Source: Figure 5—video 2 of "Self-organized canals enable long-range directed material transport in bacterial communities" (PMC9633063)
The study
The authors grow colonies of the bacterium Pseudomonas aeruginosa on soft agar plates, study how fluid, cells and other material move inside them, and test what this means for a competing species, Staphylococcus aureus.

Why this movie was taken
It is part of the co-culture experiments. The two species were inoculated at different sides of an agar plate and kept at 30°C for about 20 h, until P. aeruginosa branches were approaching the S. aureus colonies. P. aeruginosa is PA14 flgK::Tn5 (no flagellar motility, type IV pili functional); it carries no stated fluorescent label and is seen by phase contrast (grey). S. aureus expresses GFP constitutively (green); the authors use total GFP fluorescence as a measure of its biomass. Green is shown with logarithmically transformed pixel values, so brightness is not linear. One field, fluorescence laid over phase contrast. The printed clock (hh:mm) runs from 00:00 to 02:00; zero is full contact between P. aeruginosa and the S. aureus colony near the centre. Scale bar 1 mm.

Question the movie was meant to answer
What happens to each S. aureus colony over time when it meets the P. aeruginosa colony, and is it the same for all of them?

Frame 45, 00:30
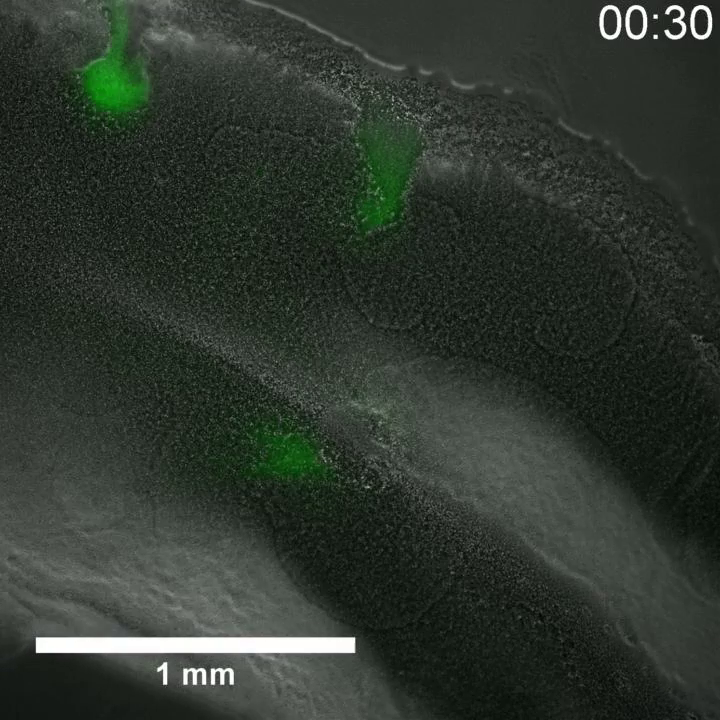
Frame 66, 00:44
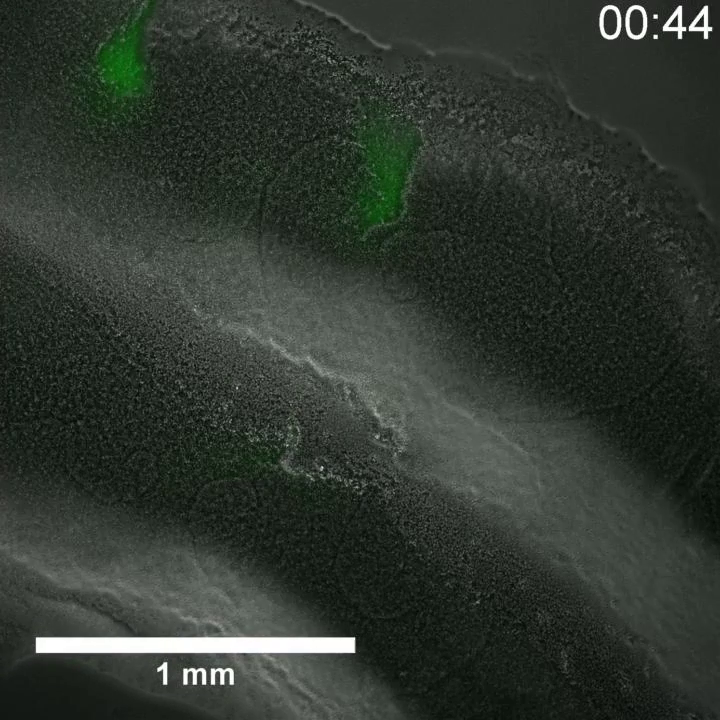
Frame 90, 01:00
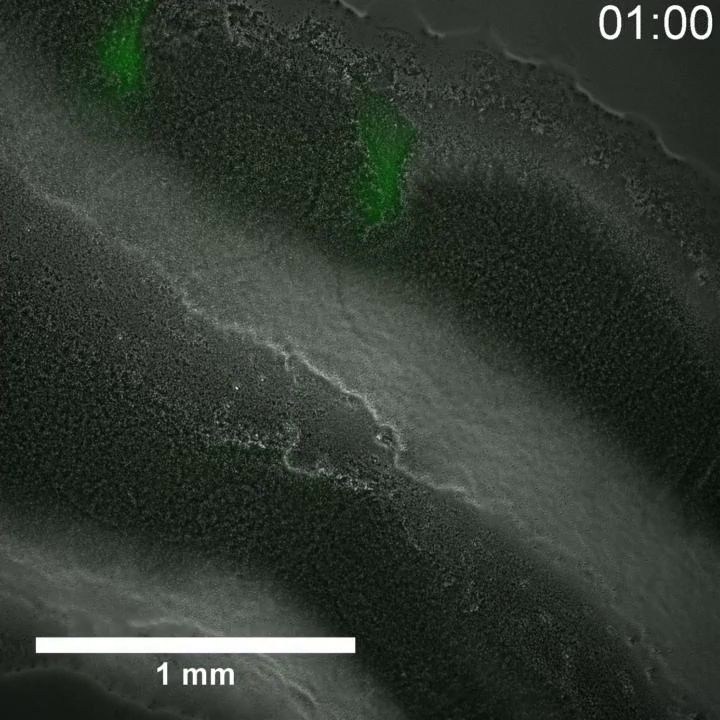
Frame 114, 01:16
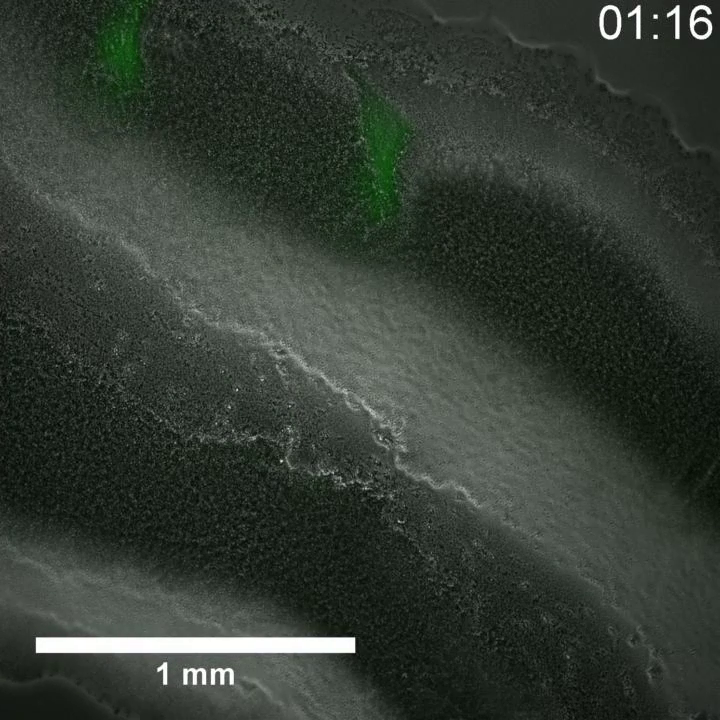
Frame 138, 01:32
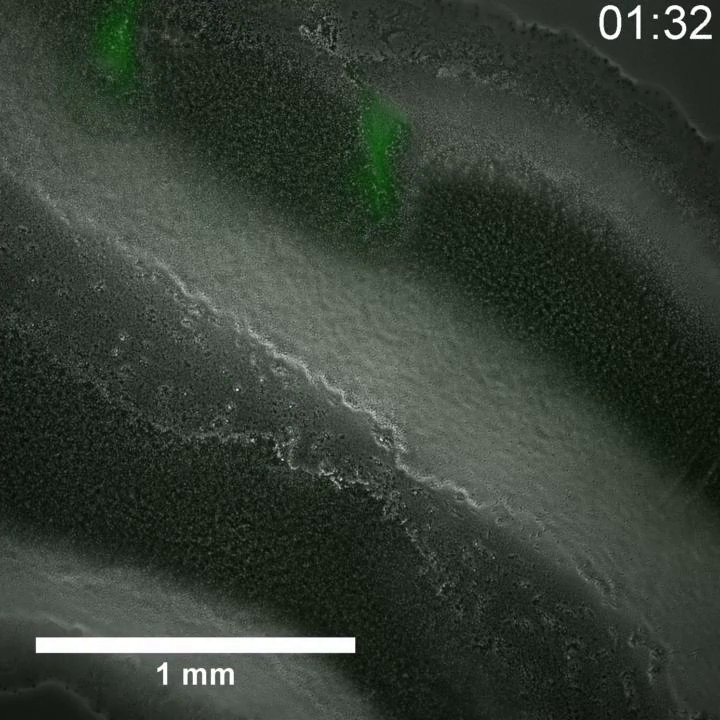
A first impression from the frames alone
S. aureus remains may seed both walls of a lane and leave a narrow neck. Seen: the outward scalloped wall first becomes sharp at 00:30-00:34 at the looser fragment's footprint. The inner wall grows from the refractile edge at the compact fragment's footprint. The flecked zone widens toward the branch tip, narrows almost to a point just on the base side of the footprint, and another flecked zone lies beyond the neck toward the base. Inference: the destroyed colony may act as an obstacle or template that fixes wall position and constricts the lane. The older ridge predates the fragmentation, so the lane's general course may be independent.

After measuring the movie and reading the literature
Canal walls first trace a destroyed colony's outline
In the one case available, a new fluid channel in a spreading Pseudomonas colony destroyed a Staphylococcus colony in its path, and the channel's sharp walls first appeared as a broken ring along that colony's old outline, with a narrow neck beside it; whether the destroyed colony caused this is untested.

The test that would show cause, placing live, killed and inert mounds in a canal's path, cannot be run on these movies. What follows is place and timing in one colony: 1 of 1 crossed by a canal.

A Pseudomonas aeruginosa branch overran three Staphylococcus aureus colonies. One lay in the path of a developing canal, a fluid lane through the dense cell layer. The first reader proposed that its two remaining pieces seeded the lane's two walls and left a narrow neck. The observation holds; the reading needs changing.

The canal came first. A ridge marking its course lay beside the colony at 8 min, reached the colony's axis by 20-24 min, and ran between the green fragments before any sharp wall existed. The fragments therefore did not set its general course.

At 30-34 min, as the last green faded, a bright, broken ring appeared. It traces the colony's former outline rather than the two fragments. At 32-36 min about a third of the brightest 1% of texture lay within 10 px of the 8-min outline, 15-17 times its share by area; 1-19 of 5760 shifted outlines did better. The later lane walls join this ring. The outer wall appears later with distance over the first 0.3 mm, but the inner wall does not: some distant stretches appear as early as the ring itself. Spread from the ring is thus only partly borne out.

Two comparisons help. A second colony, touched but not crossed, formed no ring (0 of 1), though it was never fully cleared and so is a weak control. In the one close-up canal without S. aureus, walls advance from the base as one front. That movie also shows that scalloped walls and flecks need no S. aureus.

The neck is real: about 0.13 mm, against 0.23 mm across the footprint and 0.39 mm further tipward. It sits where the old ridge enters the footprint, so a narrow canal keeping its width beside a wide cleared patch is enough to explain it.

The source paper pictures the ring in Figure 5D without comment in the legend or the passages read. Related work shows S. aureus repelling swarms (PMC10540625), pili-driven breakup of S. aureus (PMC11389416) and obstacles kinking phage fronts (PMC4690605). None of these passages describes a killed colony's outline becoming canal walls.

My verdict: the link in place is shown for this colony. That the footprint set where the lane first opened is about 50% likely; that remains made the neck, about 25%. What the rim consists of, and whether this recurs, is unknown.

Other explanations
1. Ordinary canal maturation, S. aureus irrelevant (35%). For: scalloped walls, flecks and a thin thread opening into a wide lane occur without S. aureus; the ridge predates the walls; early inner-wall onset at -220 and +100; in the control too a few bright bodies become visible near the advancing front. Against: a ring of the colony's size and place.

2. The ring is only the visible edge of leftover S. aureus or rim residue, with no effect on the lane (10%). For: colony 2's surviving edge is also refractile at 20-24 min. Against: the lane walls are continuous with the ring to 120 min.

3. Artefact of drift, repeated frames, focus or log scaling (5%). Repeats were removed; the ring is in the phase image, where the green log scaling does not apply. Focus could sharpen edges as the layer thins, but would not place them on the outline.

Separate questions. Neck equals the original ridge width: about 50%; for: it sits at the ridge's entry and is already 26-37 px wide at 60-80 min; against: the lane widens again baseward. Colony drew the ridge toward itself: about 15%; the ridge moved onto the colony by 20-24 min, but the source paper shows canal courses shifting as they develop.

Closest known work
Nearest: PMC9633063 (source, opened in passages): same movie, same colony; canals flush out S. aureus, and the ring is visible in its Figure 5D. Left as new: that the first walls lie on the destroyed colony's outline and that a neck sits beside it, n = 1.
PMC10540625 (opened, passages): S. aureus colonies deflect P. aeruginosa surfactant and repel swarm tendrils. Same: S. aureus alters P. aeruginosa's course. Differs: repulsion at a distance by living colonies, no canal walls.
PMC11389416 (opened, passages): pili-dependent invasion disrupts S. aureus colonies. Same: breakup. Differs: effect on S. aureus only.
PMC4690605 (opened, passages): isolated obstacles leave lasting kinks in phage fronts. Same: obstacle shapes a later pattern. Differs: no flow channel.
PMC9066433 and PMC3148046 (search abstracts only): patterned surfaces guide where non-living films open; analogy only.
Eight searches showed no report of a killed colony's outline setting canal walls; they cover openly licensed titles and abstracts only.

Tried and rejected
Ring-minus-interior texture score: did not detect the ring because the interior is speckled. Threshold onset times along the lane: unreliable; replaced by half-rise times, which still scatter and, for the inner wall, do not show ordered spread. Automatic lane width in the obstacle-free movie failed in the later frames, so its lack of a neck rests on eye alone. Figure 3 video 2: winding canal without S. aureus, too small a field to compare walls. Flow speed through the neck cannot be measured at 2-min spacing.

